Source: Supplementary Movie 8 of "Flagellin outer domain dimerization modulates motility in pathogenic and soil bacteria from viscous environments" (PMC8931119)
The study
The authors solve cryo-EM structures of flagellar filaments from several bacteria whose flagellin outer domains form a sheath or a screw-like surface around the filament core. They then test whether the outer domains matter for motility, comparing swimming of enterohaemorrhagic E. coli (EHEC) O157:H7, an EHEC flagellin mutant and E. coli K-12, whose filaments have no such sheath.

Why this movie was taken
It is the wild-type EHEC O157:H7 example in the set of swimming movies; companion movies show K-12 and the mutant. Live cells, washed into motility buffer, are filmed by phase contrast without any fluorescent label, so flagella are not marked. Single panel, 56 frames, 33 ms per frame (30 frames per second), about 1.8 s in all if every file frame is one recorded frame. No clock or scale bar is visible in the first and last frames. Arrows labelled "Start" (first frame) and "End" (last frame) mark a bacterium, presumably the same one.

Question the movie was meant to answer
How does a wild-type EHEC cell move over time, does it run or tumble, and how long does any tumble last?

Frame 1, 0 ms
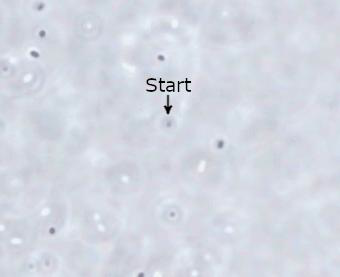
These are live *E. coli* O157:H7 cells suspended in motility buffer, each a short rod that normally carries several flagella over its body. A flagellum is a rotary motor in the envelope, driven by protons flowing into the cell, coupled through a flexible hook to a long helical filament of flagellin. From other work on *E. coli*, counterclockwise rotation gathers the filaments into a bundle that pushes the cell forward in a run. When phosphorylated CheY switches one or more motors to clockwise, the bundle loosens and the cell tumbles, then sets off in a new direction. In EHEC the flagellin outer domains add an outer layer around the filament core that K-12 lacks, and the experiment asks whether that layer changes swimming and tumbling. Filaments are invisible here, so their behaviour must be inferred from how the body moves.

The cells are spread through the depth of the fluid: some are compact and dark near the focal plane, others bright or ringed because they lie above or below it. The marked cell is faint and almost round, so it is probably slightly out of focus or tilted toward the viewer. One frame cannot show whether it is running, tumbling or drifting.

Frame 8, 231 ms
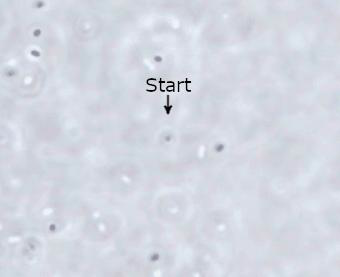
The marked cell is running. It moves steadily away from its starting arrow along a nearly straight path, covering about two body lengths in 231 ms with no pause or turn. Its motors are therefore probably turning counterclockwise, holding the filaments in a bundle that pushes at near-constant thrust. At this size, drag would stop the cell almost at once if that thrust failed, so coasting cannot explain the motion. Fluid flow cannot either: a neighbour travels the opposite way, others cross at different angles, and several dark cells barely move.

Two bright, out-of-focus neighbours swing their long axes between frames while still making headway. This is probably wobble, in which the body counter-rotates against an off-axis bundle to balance its torque, and not tumbling, which would interrupt progress. At 33 ms per frame the wobble is too coarsely sampled to give its rate. The marked cell stays faint and compact, so its own wobble is unreadable.

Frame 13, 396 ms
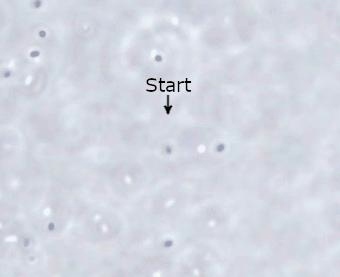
The marked cell is still in the same run. It covers roughly another one and a half body lengths along almost the same line, at about its earlier pace, with no stop or turn. Its bundle has therefore probably held together, with most motors still counterclockwise, for nearly 0.4 s. The cell also becomes darker and better defined, so its path probably tilts toward the focal plane, and its speed in the image would slightly underestimate its true speed.

A dark swimmer lower in the field runs faster, covering more than two body lengths on a nearly straight diagonal, while its outline alternates between elongated and round. That fits body wobble during a run.

The bright cell nearest the marked one behaves differently: it swings from lying flat to end-on within about 66 ms, then stays end-on with little lateral movement. This could be a tumble, but a turn onto a path along the viewing axis or passive rotation would look similar.

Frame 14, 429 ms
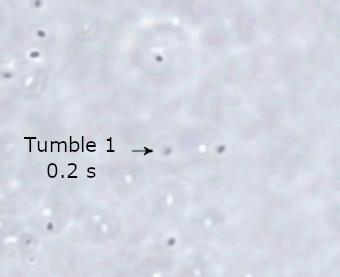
The marked cell may be leaving its run, and the authors label this moment "Tumble 1, 0.2 s". Between these two frames it advances about two-thirds as far as its average step during the run, no shorter than several single steps it made while running. Its faint body also swings from lying roughly along its path to lying obliquely across it. Both changes could still be wobble, so the label, more than this frame pair, identifies the tumble.

If it is a tumble, one or more motors have probably bound enough phosphorylated CheY to switch to clockwise, pulling their filaments out of the bundle. Thrust would then become weak and misdirected, and drag would slow the cell within far less than one frame. The dark swimmer lower in the field keeps running, so flow has not changed around them. A labelled duration of 0.2 s spans about six frames; whether the cell resumes running by then remains to be seen.

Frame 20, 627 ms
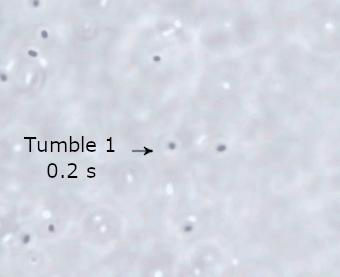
The marked cell has stopped running and is tumbling, which strengthens the earlier, tentative reading. Over 165 ms, to 594 ms, it shifts by only about half a body length, in small uneven steps that carry it sideways and partly back along its first run, while its outline changes between round and slightly elongated with differing tilts. Some filaments are probably turning clockwise outside the bundle, so the remaining thrust has no steady direction and the body reorients almost in place. The cell also darkens, so some motion along the viewing axis may be hidden.

The last step, to 627 ms, is longer, at least as long as an average run step. It could be the bundle re-forming, in keeping with the labelled 0.2 s, but one step does not establish a new run or its direction.

The dark swimmer lower down covers about two and a half body lengths along its diagonal, so the pause remains specific to the marked cell. Its bright neighbour resumes swinging while advancing slowly, making strong wobble likelier than the tumble suggested earlier.

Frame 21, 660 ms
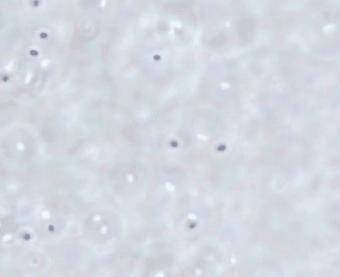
The marked cell is probably coming out of its tumble. It moves about a third of a body length in this one frame, a pace like its earlier run and the second such step in a row, after several short, uneven ones. The authors' tumble label also disappears here, having been shown from about 429 to 627 ms, which agrees with their 0.2 s.

If thrust has returned, the clockwise motors have probably switched back to counterclockwise, letting stray filaments rejoin the bundle. In other work on *E. coli* this switching is stochastic, and fluctuations in phosphorylated CheY probably help several motors switch together [PMC3917375]; the phosphatase CheZ helps keep its level low. Its body looks darker and slightly elongated, but not clearly aligned with the step, so the bundle may still be settling or the body may be wobbling. Two steps cannot fix the new heading, and whether it persists is still open.

The dark swimmer lower down continues its diagonal run, moving further than the marked cell, while the bright neighbour swings again and advances about as far as the marked cell, as expected of a wobbling swimmer.

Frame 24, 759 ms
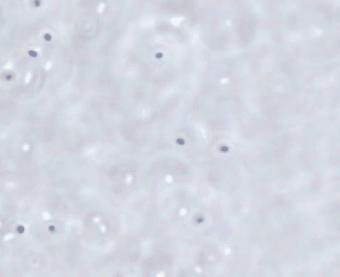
The marked cell is keeping up its net progress, which supports the reading that its tumble has ended and its filaments have probably regathered behind it. Over 99 ms it covers a little under one body length: the first step is shorter, and the next two are at or above its earlier run pace. The individual steps vary in direction, so its bundle may still be tightening or its body wobbling, and the new heading is only roughly set. Its sharper outline suggests that it is moving closer to the focal plane or lying flatter.

The dark swimmer below separates from a bright cell that was beside it, each going its own way. This argues again for self-propulsion over fluid flow. The dark swimmer still advances, but its later steps shorten to about the marked cell's pace; slower thrust, wobble or a path tilting in depth could each explain this.

Another bright cell alternates between oblique and round nearly every frame while advancing about one body length along its own course. It is therefore probably running, with body wobble sampled near or below its true rate.

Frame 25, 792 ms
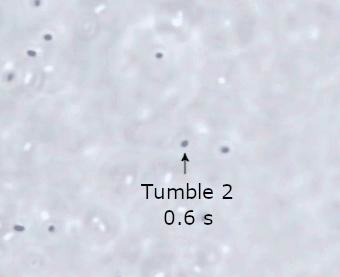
The marked cell may be starting a second tumble, but its motion does not yet show one. The authors label this frame "Tumble 2, 0.6 s", yet the cell still advances about half a body length, at least as far as in its recent steps. Thrust has therefore not visibly failed. What changes is its body, which swings from lying roughly along its path to lying obliquely across it and looks shorter, perhaps tipped in depth. A motor switching to clockwise and pulling its filament from the bundle could turn the body this way, but so could wobble.

If the label is right, the run between tumbles lasted only about 0.17 s. Runs this brief are expected in *E. coli*, where run lengths vary widely, though the bundle may never have fully re-formed. A 0.6 s tumble would be long compared with the typical 0.1–0.2 s reported for K-12, and should last until about 1.4 s.

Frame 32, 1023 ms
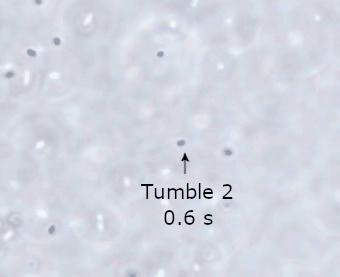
The marked cell is now clearly tumbling, so the second tumble left uncertain at 792 ms is supported. Over 231 ms it ends only about half a body length from where it began: it creeps forward until about 858 ms, reverses by about a full body length by 990 ms, then edges forward again. The filaments therefore probably still push, but without a lasting shared direction. Its body meanwhile swings repeatedly, by tens of degrees between some frames.

Thermal rotation should turn a cell this size by much less per frame. The dark neighbour beside it keeps nearly the same tilt and drifts slowly, by a similar net distance but without reversing. Motor-driven torque from splayed filaments is thus likelier, although a steeply tipped body would exaggerate the apparent turns. A dark swimmer just below covers about three body lengths while fading out of focus, so the medium still allows fast swimming.

This episode already outlasts the first tumble. CheY-phosphate may be keeping some motors clockwise, or filaments may be slow to rebundle; body motion cannot distinguish these, nor implicate the outer domains.

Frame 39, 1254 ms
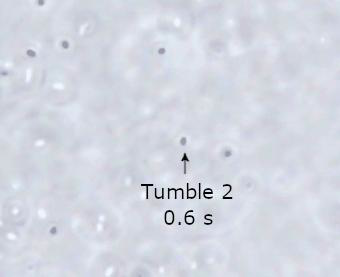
The marked cell is still tumbling, 0.46 s after the label appeared: its motors keep doing work but carry it nowhere. It ends about a third of a body length from where it began, although its back-and-forth steps add up to a little over three body lengths and several are longer than its first-run steps. Its long axis turns by roughly a quarter circle in the first 66–99 ms. It then backtracks more than half a body length, looking fainter and rounder, probably tipped in depth, before returning with nearly its previous tilt.

The dark neighbour hardly shifts throughout, so flow or stage movement cannot explain these excursions. The faint swimmer below covers another three body lengths along a steady course. Intermittent thrust from filaments that partly gather and splay again would fit, probably with some motors still clockwise. A brief snag on the glass by a filament could also hold the cell in place. Its tilt is similar in the last two frames, but no sustained run follows yet, so rebundling is not shown.

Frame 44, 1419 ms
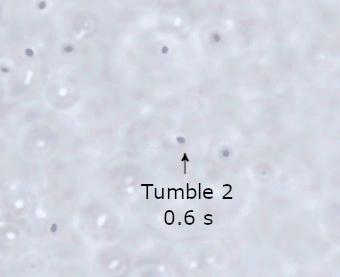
The marked cell is still tumbling 0.63 s after the label appeared, so it shows no escape from this episode even though it has reached the authors' rounded 0.6 s. Its steps add up to nearly two body lengths, yet it ends only about a third of a body length away: it shifts back by half a body length, lingers there looking rounder and probably tipped in depth, then returns. In the last 33 ms its long axis swings by more than 45 degrees with almost no displacement. Torque without sustained thrust suggests that its filaments still pull in conflicting directions, with at least one motor probably still clockwise or the bundle failing to hold.

The excursions roughly retrace a small area, so a brief snag on the glass remains possible. The faint swimmer below advances another two to three body lengths along a steady course, while the dark neighbour hardly shifts. The last swing could set a new heading, but only sustained progress along it would show rebundling.

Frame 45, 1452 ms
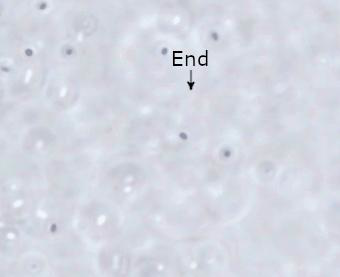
The marked cell may be leaving its second tumble: in 33 ms it moves about half a body length, at least as far as a typical step in its first run. The authors' tumble label also disappears here, after being shown from 792 to 1419 ms, which matches their 0.6 s. Some coherent thrust has probably returned, as expected if its filaments are rebundling.

One step is weak evidence, because the cell made similar excursions during the tumble and then retraced them. Its long axis turns only slightly and lies across the step instead of along it. A settled bundle should push the body roughly lengthwise, so the bundle may still be off-axis or the body tipped in depth. The step does point broadly toward the new "End" arrow, several body lengths away, but that marks a later position. Continued progress toward it would confirm a run and make a lasting snag on the glass unlikely. The dark neighbour hardly shifts, so flow does not explain the step.

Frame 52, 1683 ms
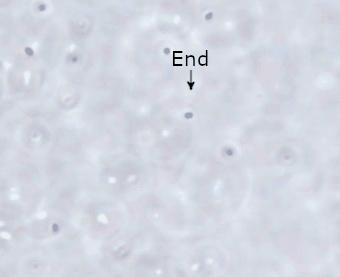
The marked cell is running again, so the escape that rested on one step at 1452 ms is now supported: its filaments have probably rebundled, with most motors turning counterclockwise. It covers a little over two and a half body lengths in 231 ms, along a fairly straight course toward the "End" arrow. That is about one and a half times the distance it covered in the first 231 ms of the movie. Stronger thrust is possible, but the earlier run was probably tilted in depth, which would have hidden part of its speed. Its steps vary in length but never retrace, and net progress is about nine-tenths of the summed path, unlike during the tumble.

Its body first swings into line with the path, then turns through oblique to lie almost across it by 1683 ms, without interrupting headway. Strong wobble about an off-axis bundle would explain this, so body tilt alone is a poor sign of tumbling in this short cell.

The dark neighbour hardly shifts, while two other swimmers advance at similar rates on different headings, arguing against flow. A lasting snag is now excluded; a brief one during the tumble is not.

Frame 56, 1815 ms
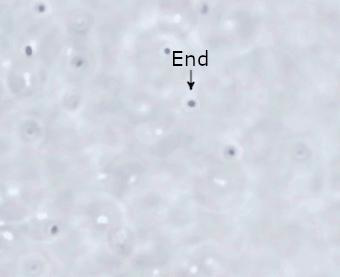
The marked cell is still running as the movie ends, so its bundle has probably held for about 0.36 s since the second tumble. It covers nearly one and a half body lengths in 132 ms toward the "End" arrow without retracing. Its last two steps are shorter, which could reflect wobble or a tilted path as easily as weaker thrust. Its body turns from across the path through round and oblique to nearly across again, supporting wobble about an off-axis bundle. The dark neighbour hardly shifts, while a faint swimmer beyond it keeps its own course.

This cell therefore ran, tumbled for a labelled 0.2 s, ran briefly, tumbled for 0.6 s and ran again, spending roughly 45% of 1.8 s tumbling. That is high against the minority of time reported for K-12, but one short track cannot give a population average. Whether the flagellin outer domains prolong tumbles, perhaps by altering rebundling, requires comparison with the mutant and K-12 cells.

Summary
This EHEC cell swims by turning several helical flagella with proton-driven motors. From other *E. coli* work, counterclockwise rotation bundles the filaments for a run. CheY-phosphate switches motors to clockwise, which loosens the bundle and reorients the cell until the filaments regather. Filaments and signalling are invisible here, so both are inferred from the body's motion.

The marked cell ran nearly straight from 0 to about 0.4 s. It then shifted little while its body changed tilt, during the labelled first tumble (429–627 ms). It advanced again from about 0.66 s along a new, loosely held heading. The second labelled tumble (792–1419 ms) brought repeated turns and back-and-forth excursions with little net progress. From 1452 ms it ran for about 0.36 s to the movie's end, about 40% faster in the image than in its first run, finishing on the opposite side of its starting point from the first run. The first run may have been tilted in depth, so a true change of speed is not shown. Neighbours swimming on different headings, and others barely shifting, rule out flow as the cause. The body also wobbled during runs, so tilt alone did not mark tumbling.

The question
The movie answers clearly for this one cell: it alternates runs and tumbles. The runs show best at 0–396 ms and 1452–1815 ms, and the tumbling best at 462–594 ms and 858–1419 ms. The labels give tumbles of 0.2 and 0.6 s, about 45% of the track, and the motion broadly agrees. Exact boundaries are less certain: the cell still advanced until about 858 ms, after the second label appeared, and a run-like step came by 627 ms, before the first label ended. For K-12, other work gives mean tumbles of 0.1–0.14 s and runs near 1 s [PMC3329434]. One cell followed for 1.8 s cannot give a typical EHEC tumble duration. Nor can it show that the outer domains lengthen tumbles. The companion examples are single cells too: a K-12 tumble is labelled 0.2 s and a flagellin-mutant "erratic tumble" 3.5 s, so altering the flagellin did not simply shorten tumbling there. Many tracks of each strain are needed.

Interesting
First, the second tumble included excursions of half to one body length that were then retraced, with single steps as long as run steps. The filaments may partly rebundle and splay again, or one may briefly snag on the glass. A companion movie of an EHEC cell with labelled filaments shows them splayed during tumbles of about 0.4 and 0.6 s, but is too slow to resolve brief rebundling. I am confident of the motion but not the cause. Labelled filaments filmed at several hundred frames per second, away from surfaces, would separate these.

Second, the shorter tumble was followed by the larger turn: about 100 degrees in the image, against roughly 60 degrees after the longer one. Turn angle may depend more on which filaments leave the bundle than on duration. Confidence is low, with two tumbles, a loosely held heading between them and depth unseen; three-dimensional tracking of many cells would test it.

Third, several dark cells barely moved beside fast swimmers. One near the upper left shuffled back and forth over about a body length, swinging its body, and then set off on a steady course from about 0.6 s. It can be followed throughout, so it may have ended a long tumble or come free of the glass. The cells that stayed put may lack working flagella, adhere to the glass, or be pausing. Longer tracking with flagellar staining would distinguish these.

